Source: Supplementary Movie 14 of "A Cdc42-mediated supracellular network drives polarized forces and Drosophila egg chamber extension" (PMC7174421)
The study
The authors use live imaging, genetics, optogenetics and infrared femtosecond laser cuts to study actin and myosin at the basal side of the follicle cells, the epithelial monolayer surrounding the germline cyst, while the egg chamber elongates (about stages 9-10). Stress fibres run along the dorsal-ventral (DV) axis, and neighbouring cells send filopodia towards each other.

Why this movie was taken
It is a mechanical test of a filopodium. Basal view of a dissected, live egg chamber. Red: myosin II (MyoII-mCherry). Green: membrane marker mCD8GFP, expressed only in scattered clone cells, so that their filopodia can be seen. The laser cuts the actomyosin network of several cells along a line parallel to the anterior-posterior axis (horizontal, by the paper's method) and across a filopodium. No Cdc42 manipulation is mentioned. The white arrowhead marks the current position of the filopodium tip. Single panel; printed clock from 00:00 to 05:09 (min:s), about 1 s per frame. Scale bar 10 µm (from the matching figure). The exact time of the cut is not stated.

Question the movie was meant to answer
After the cut, how does the filopodium tip move relative to the cell it belongs to and to the neighbouring cell, and does the filopodium's shape or length change?

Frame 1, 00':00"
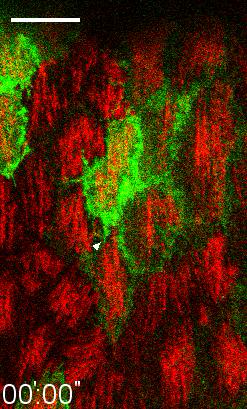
Basal follicle cells pull on the egg chamber with parallel actomyosin bundles that act as a contractile corset around the DV circumference, resisting widening while the chamber lengthens along AP. MyoII-mCherry shows this network loaded with motor: most cells carry striated arrays running along DV, with myosin levels differing from cell to cell, as expected if, as known from other work at these stages, basal myosin pulses without full synchrony. No linear gap crosses the arrays, so the network looks uncut.

Scattered mCD8GFP clone cells reveal membrane that would otherwise be lost among their neighbours. The central bright cell, apparently a single cell because no membrane divides its two offset MyoII patches, sends thin protrusions sideways over or between neighbours, and extends a short filopodium, roughly 2–3 µm, along DV from its tapered end. Its arrowed tip reaches the border region of neighbouring cells rich in myosin fibres.

Fibres under tension should recoil along DV when cut along AP, carrying whatever is attached to them. A filopodium held only by its own cell should retract with that cell; one anchored to the neighbour should have its tip carried the other way, and might stretch or break. This single frame cannot tell whether the tip is attached, under tension or simply lying against the neighbour.

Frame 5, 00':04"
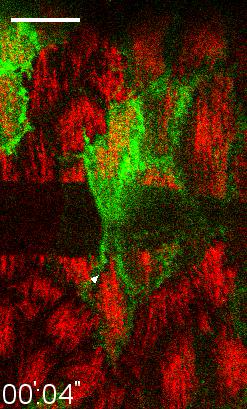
Severed DV fibres snap apart, showing that the basal network was under tension. The cut falls between 00:02 and 00:03. The MyoII-free band then widens from roughly 7 to 11 µm by 00:04, and the fibres on both sides shift away from it, so bleaching alone cannot explain the gap. Recoil this fast is probably elastic release slowed by viscous drag, rather than new contraction.

The bright clone cell's upper body recoils with its side of the network, while its filopodium tip travels about 4–5 µm the other way, keeping pace with the neighbour's myosin fibres. Most of the tip's movement comes in the first second. The mCD8GFP membrane stays continuous across the gap, and the protrusion is drawn from 2–3 µm into a strand of about 8 µm, although part of that is the cell's own tapered end stretching.

This favours a tip mechanically coupled to the neighbour over one held only by its own cell. Adhesion is probable, but shared attachment to the basement membrane remains possible.

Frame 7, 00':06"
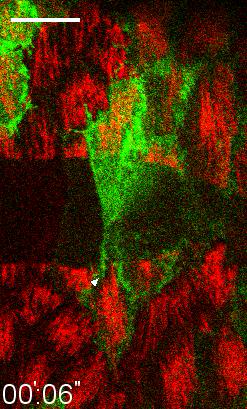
The severed network keeps relaxing, but mainly on the side carrying the bright clone cell. Those cut fibre ends retreat about 3.5 µm, roughly 2 µm in the first second and a little over 1 µm in the next, a slowing that fits drag-limited elastic release. The opposite ends move only about 1 µm, so the MyoII-poor gap widens from about 11 to 15 µm. Lower remaining tension or firmer basal attachment there could explain the asymmetry.

The clone cell's far end and side protrusions travel back with its own network, but its tapered end stays almost in place, so the cell body lengthens by about 3 µm. The filopodium beyond it remains a continuous strand of about 8 µm, and its tip advances about 0.5 µm with the neighbour's fibres. The added strain therefore goes mostly into the clone cell's body. A tip that holds while its own cell recoils supports anchorage. The still tapered end is harder to read: it may be held by the basement membrane, but it also lies near the middle of the opening, roughly on the line of the cut, where stretch alone would move it little and laser damage could have pinned it.

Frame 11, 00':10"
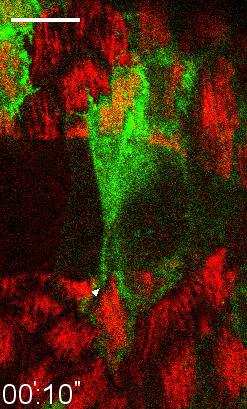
The cut network is still relaxing, but more slowly and less lopsidedly. On the clone cell's side the severed fibre ends retreat about 3 µm over these four seconds, down to roughly 0.5 µm in the last, while the opposite ends move about 1.5–2 µm. The MyoII-poor gap therefore reaches about 20 µm. The opposite side's nearly steady creep weakens the earlier idea that it is firmly anchored; slower, more drag-limited relaxation is now more likely. MyoII has not visibly refilled the gap, so no repair contraction is evident yet.

The filopodium tip moves about 1.4 µm with the neighbour's fibres, almost matching their displacement. The clone cell's upper end and side protrusions recoil the other way by about 2 µm, and its tapered end barely moves. Both the cell body and the filopodium are thus being drawn out, the latter from about 8 to 9 µm, without a visible break. This strengthens the case for a tip that holds to the neighbour under load, though shared matrix attachment is not excluded.

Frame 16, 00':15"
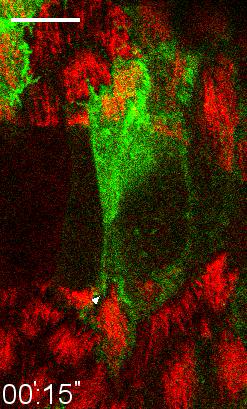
The cut network is still relaxing, but it is losing its drive. On the clone cell's side, the severed MyoII ends retreat about 2 µm, slowing from roughly 0.6 to 0.3 µm/s. The opposite ends move about 1.3 µm, so the gap reaches about 23 µm. No MyoII refills it, and the slow decay still fits dissipating elastic tension.

The filopodium tip again follows the neighbour's fibres, by about 1.2 µm. The clone cell's upper end and side protrusions recoil about 1.5 µm the other way, while its tapered end holds nearly still. The continuous strand lengthens by roughly 1 µm more, so the connection survives as the load probably declines. This supports coupling to the neighbour, without separating cell adhesion from shared matrix attachment.

Beside the strand, a weakly labelled cell's membrane outline can now be traced farther across the MyoII-free zone. This suggests that the laser disrupted the basal actomyosin while sparing much of the membrane, although a slight focus shift could also sharpen this outline.

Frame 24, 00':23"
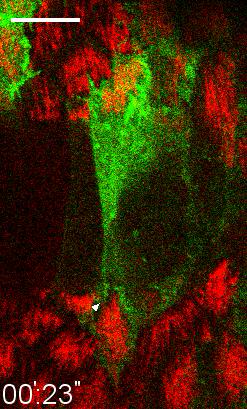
The severed network has passed from fast recoil into slow creep, so most of the tension stored before the cut has probably been released. On the clone cell's side, the MyoII ends retreat only about 1 µm over eight seconds, and the opposite ends about as far. That is roughly 0.1 µm/s on each side, down from about 0.3, and the gap reaches about 25 µm. The early asymmetry is now gone, which fits two sides relaxing at different rates better than firm anchorage of one. MyoII still does not refill the gap.

The filopodium tip moves about 1 µm, again matching the neighbour's fibres. The clone cell's upper end recoils slightly less the other way and its tapered end holds, so the strand stretches by about another 1 µm without visibly breaking. Its fainter signal may reflect membrane thinning, but the weakly labelled outline beside it also fades, so focus drift or bleaching could contribute. The coupling thus persists under slow loading, still without showing what holds the tip.

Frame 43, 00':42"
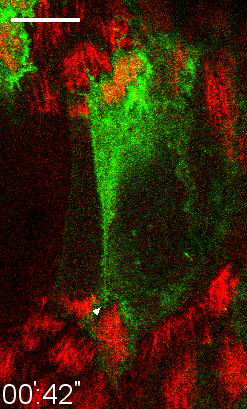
The severed network is close to a new mechanical balance, with most of its stored tension already spent. Over 19 seconds the MyoII ends on the clone cell's side retreat at most about 1 µm, less in the cell next to the clone, and the opposite ends move about 0.5 µm. That is roughly 0.05 µm/s or slower, and the gap reaches about 26 µm. MyoII does not refill it, so active repair is still not evident.

The filopodium tip creeps about 0.5 µm with the neighbour's fibres and does not spring back toward its own cell. The tapered end stays put, so the strand lengthens only slightly, to roughly 11 µm. It now looks narrower, straighter and more distinct, as expected of a tether still under some tension. Its clearer signal weakens thinning as the explanation for the earlier fading; focus drift is likelier. Sustained holding argues against a tip merely dragged by the initial recoil, but does not identify the anchor.

The weakly labelled membrane outline turns wavy within the gap, perhaps because it has lost cortical support.

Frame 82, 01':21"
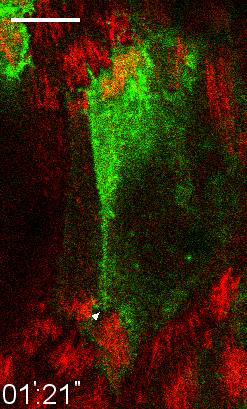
The cut tissue has nearly stopped relaxing: over 39 seconds, severed MyoII ends on either side of the gap creep apart by at most about 0.5 µm each, or roughly 0.01 µm/s. Faint, grainy MyoII signal is slightly more apparent in parts of the gap, but no fibres have formed there, so it could be early recruitment or just a small focus change.

The filopodium tip shifts about 0.5 µm with the neighbour's myosin-rich patch, while the tapered end stays put. The strand therefore remains continuous and lengthens only slightly, to about 12 µm. By contrast, the uncut clone cell farther away shortens its small edge protrusions, showing that its protrusions can retract in this time. The tip's persistence thus fits a sustained hold on the neighbour, although matrix attachment remains possible.

The weakly labelled, wavy membrane now fades along its length and ends in a rounded loop about 2–3 µm across, probably slack membrane folding or blebbing where cortical support was lost.

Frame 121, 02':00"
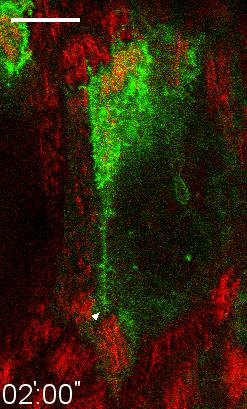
The cut cells are moving from passive recoil to an active response: they are probably rebuilding basal actomyosin. MyoII puncta and short DV-aligned streaks accumulate progressively in the gap, in the narrow cell beside the clone and the cell beyond it, and speckles appear in the clone cell's tapered body. This supports early recruitment over the focus change I had allowed earlier. The large MyoII-poor region on the clone's other side barely refills, and fibres farther along that side dim more than distant uncut cells do, so bleaching alone does not explain it. Recovery is uneven. The gap is not closing, so this myosin is not yet producing visible shortening across it.

The clone cell's broad tapered end narrows and draws back about 4 µm, perhaps through local contraction or membrane draining from a stretched process, leaving a longer thin strand. A small bulge on that strand and the tip itself hardly move, so the strand gains length from the cell body rather than by stretching. Because the bulge lies between the body and the tip and does not follow, little of this pull may reach the tip, and the withdrawal by itself does not test the tip's anchorage.

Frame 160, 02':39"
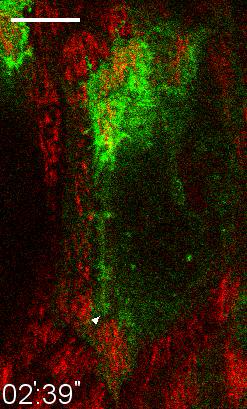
Cells on the clone's side of the cut are reloading their basal cortex with myosin, in step with retraction of the clone cell's body. In the tapered body, MyoII speckles intensify while its membrane-rich edge withdraws another 3 µm or so and short spikes appear along its sides, consistent with local contraction, though membrane draining from the stretched process could contribute. Two cells over, faint MyoII becomes rows of bright DV-aligned beads, probably reassembling fibres. The large region on the clone's other side stays nearly empty. The older MyoII array beyond it shifts about 2 µm farther from the cut and loses about a third of its signal, far more than distant cells do, so it is probably disassembling or leaving focus. The gap does not close.

The tip again shifts only about 0.5 µm with the neighbour's myosin patch. The strand shows no clear break, but after about 02:20 it becomes fainter, broader and knobbly, perhaps from slackening or membrane redistribution; the neighbouring loop also dims somewhat, so focus may contribute. The bulge has become a short bar across the strand and remains fixed as the body retreats. Its position roughly on the line of the cut makes membrane pinned by laser damage as likely as a matrix attachment.

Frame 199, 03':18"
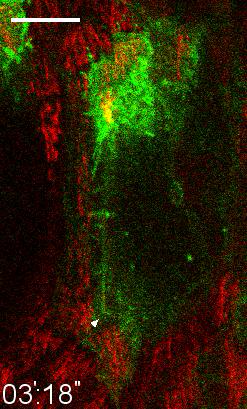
The clone cell and the cell two over now appear to be contracting, not just reloading myosin. In the clone cell's tapered body, scattered MyoII speckles gather steadily into one dense, short cluster while the membrane-rich edge draws back roughly another 3 µm. It leaves a thin bright spike whose end stays nearly in place, so this is more likely a leftover process than new outgrowth. Two cells over, MyoII beads merge into continuous strands, and their gap-facing end withdraws about 3 µm. Myosin is therefore pulling locally, away from the wound: it compacts each side without closing the gap, whose region beyond the clone stays nearly empty.

The filopodium tip creeps about 0.5 µm with the neighbour's myosin patch, and the bulge holds still. Between them, the strand smooths into a thin, straight line, which weakens my suggestion of lasting slackening. Its link to the retreating body is now very faint, so the tip's hold on the neighbour says little about load from its own cell.

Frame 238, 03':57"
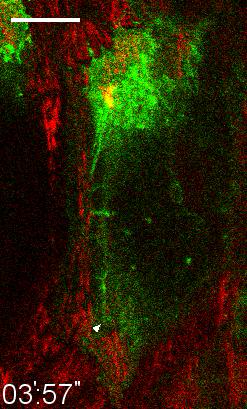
The clone cell and the cell two over keep contracting away from the wound, but more slowly, as though their new MyoII arrays are nearing a balance with resistance from the surrounding tissue. The clone's MyoII cluster shortens from about 4.5 to 3.5 µm and shifts deeper into the body. The membrane-rich edge follows by only about 1 µm, against 3 µm in the previous interval. Two cells over, the gap-facing end of the MyoII bundle retreats about 1.5 µm as its strands pack together. The narrow cell between them keeps thin DV strands across much of the gap without visibly shortening, and the large region beyond the clone remains nearly empty.

The spike's end stays fixed while its base recedes, further support for a leftover process rather than outgrowth. The filopodium tip again moves about 0.5–0.7 µm with the neighbour's myosin patch. Its strand dims and regains a small knot while the upper bulge holds still, probably because membrane redistributes along it. The tip thus remains coupled to the neighbour, but its link to the clone body is still too faint to show that force passes between them.

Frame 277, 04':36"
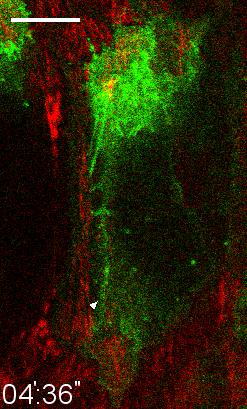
The filopodium appears to lose its hold on the neighbour and retract. Until about 04:21 the tip still stays with the neighbour's myosin patch. It then withdraws roughly 3 µm toward its own cell in about six seconds and almost stops, while that patch creeps about 0.5 µm the other way over the interval. The knot on the strand follows more slowly, by 1.5–2 µm, but the upper bulge stays fixed, so the shortening is confined between bulge and tip. At about 0.5 µm/s, fast at first and then slowing, it looks like the release of stored tension, but speed alone does not exclude active retraction. Beyond the arrowed tip only isolated membrane puncta remain where a faint thread had reached the neighbour, so detachment is likely, although a thread too thin to detect could persist.

The clone's MyoII cluster shrinks and dims, and its membrane-rich edge re-advances slightly, by up to 1 µm, so its contraction is probably relaxing. Two cells over, the MyoII bundle still compacts, its end retreating about 1–1.5 µm, and across the gap MyoII also condenses into a bright cluster. Recovery thus remains unsynchronised between cells.

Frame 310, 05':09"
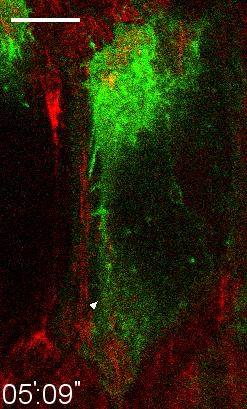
The filopodium settles at its shortened length. Over 33 seconds its arrowed tip neither retracts nor regrows measurably, and the upper bulge stays fixed, so the earlier shortening was a brief episode rather than the start of full withdrawal. The remaining strand persists and its part next to the bulge becomes thicker and brighter, as if membrane gathers there. Short, faint MyoII streaks beside the strand also become slightly clearer, perhaps late recruitment along this border. No continuous thread is visible between the tip and the neighbour, so there is no sign of renewed contact.

The clone cell keeps relaxing: its MyoII cluster dims and its membrane-rich edge re-advances by about 1 µm, enclosing the base of the leftover spike while the spike's end stays put. Cortical tension is probably falling, letting the membrane spread back. Two cells over, MyoII packs into a denser wedge whose end withdraws about 1–1.5 µm, and across the gap a loose cluster condenses and draws back 1–2 µm, so contraction there still pulls away from the wound. The gap remains open at the end.

Overall, the tip followed the neighbour through recoil and for about four minutes afterwards while the filopodium stretched, supporting mechanical coupling without identifying the anchor.

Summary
Basal follicle cells carry DV-aligned actomyosin bundles that contract like a corset around the egg chamber. The cut, between 00:02 and 00:03, revealed their tension: severed MyoII ends sprang apart, leaving a gap of about 11 µm by 00:04, 20 µm by 00:10 and 26 µm by 00:42. Recoil decayed from micrometres per second to roughly 0.01 µm/s by 01:21, as expected of elastic release slowed by drag.

The clone cell's far end recoiled with its own network, while its filopodium tip moved the opposite way with the neighbour's myosin. The cell's tapered end stayed nearly fixed, so both body and filopodium stretched.

From about 02:00, some cells clearly re-accumulated MyoII. The clone cell's MyoII condensed as its tapered body withdrew by 03:18, then dimmed as the membrane spread back. Other cells condensed myosin into wedges or clusters drawn away from the wound, and the gap never closed. From about 04:21 the tip withdrew about 3 µm within seconds, then held until 05:09.

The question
The movie answers the question clearly for motion and shape, and partly for mechanism. Between 00:00 and 00:10 the tip moved about 6–7 µm with the neighbour's fibres, opposite to its own cell's far end. By 00:04 the tip and the MyoII of the narrow neighbouring cell had both moved about 4.8 µm, while the next cell's MyoII had moved only about 3.5 µm. The filopodium stretched from 2–3 to about 9 µm, then to about 12 µm by 01:21, becoming a thin, straight strand without a visible break. The tip kept following the neighbour until about 04:21, then withdrew roughly 3 µm at about 0.5 µm/s.

This supports mechanical coupling to the neighbour. Direct adhesion is probable, but shared matrix attachment is not excluded. Late detachment is likely, because no continuous thread remained beyond the tip, only scattered puncta; a thread too thin to detect is possible. One cut cannot show how general this is.

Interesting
Myosin returned unevenly: several cells reassembled and compacted MyoII away from the gap, while the large region beyond the clone stayed nearly empty and the older array beyond it dimmed far more than distant cells. Cells may differ in damage or in Rho–ROCK activation, and focus may add to the dimming. The unevenness is clear, its cause is not. RhoA and calcium sensors, ROCK inhibition and smaller cuts would test this.

The tapered end barely moved during recoil, and later the bulge and the end of a leftover spike stayed fixed while the body withdrew. These may be basement-membrane attachments resembling retraction fibres. However, the tapered end and bulge lie near the middle of the opening and roughly on the line of the cut, where stretch causes little movement and laser damage could pin membrane. I am moderately confident in the fixed points, not in their nature. Imaging integrin, talin and collagen IV, repeating the cut after integrin knockdown, and placing it away from the filopodium's base would test it.

The tip's late withdrawal was brief and fast, and the bulge did not follow. An adhesion may have slipped and released stored tension, or the distal part may have actively shortened; confidence in the shortening is good, in its cause low. Brighter membrane and F-actin labels, tagged E-cadherin and a second cut through the strand could distinguish these.

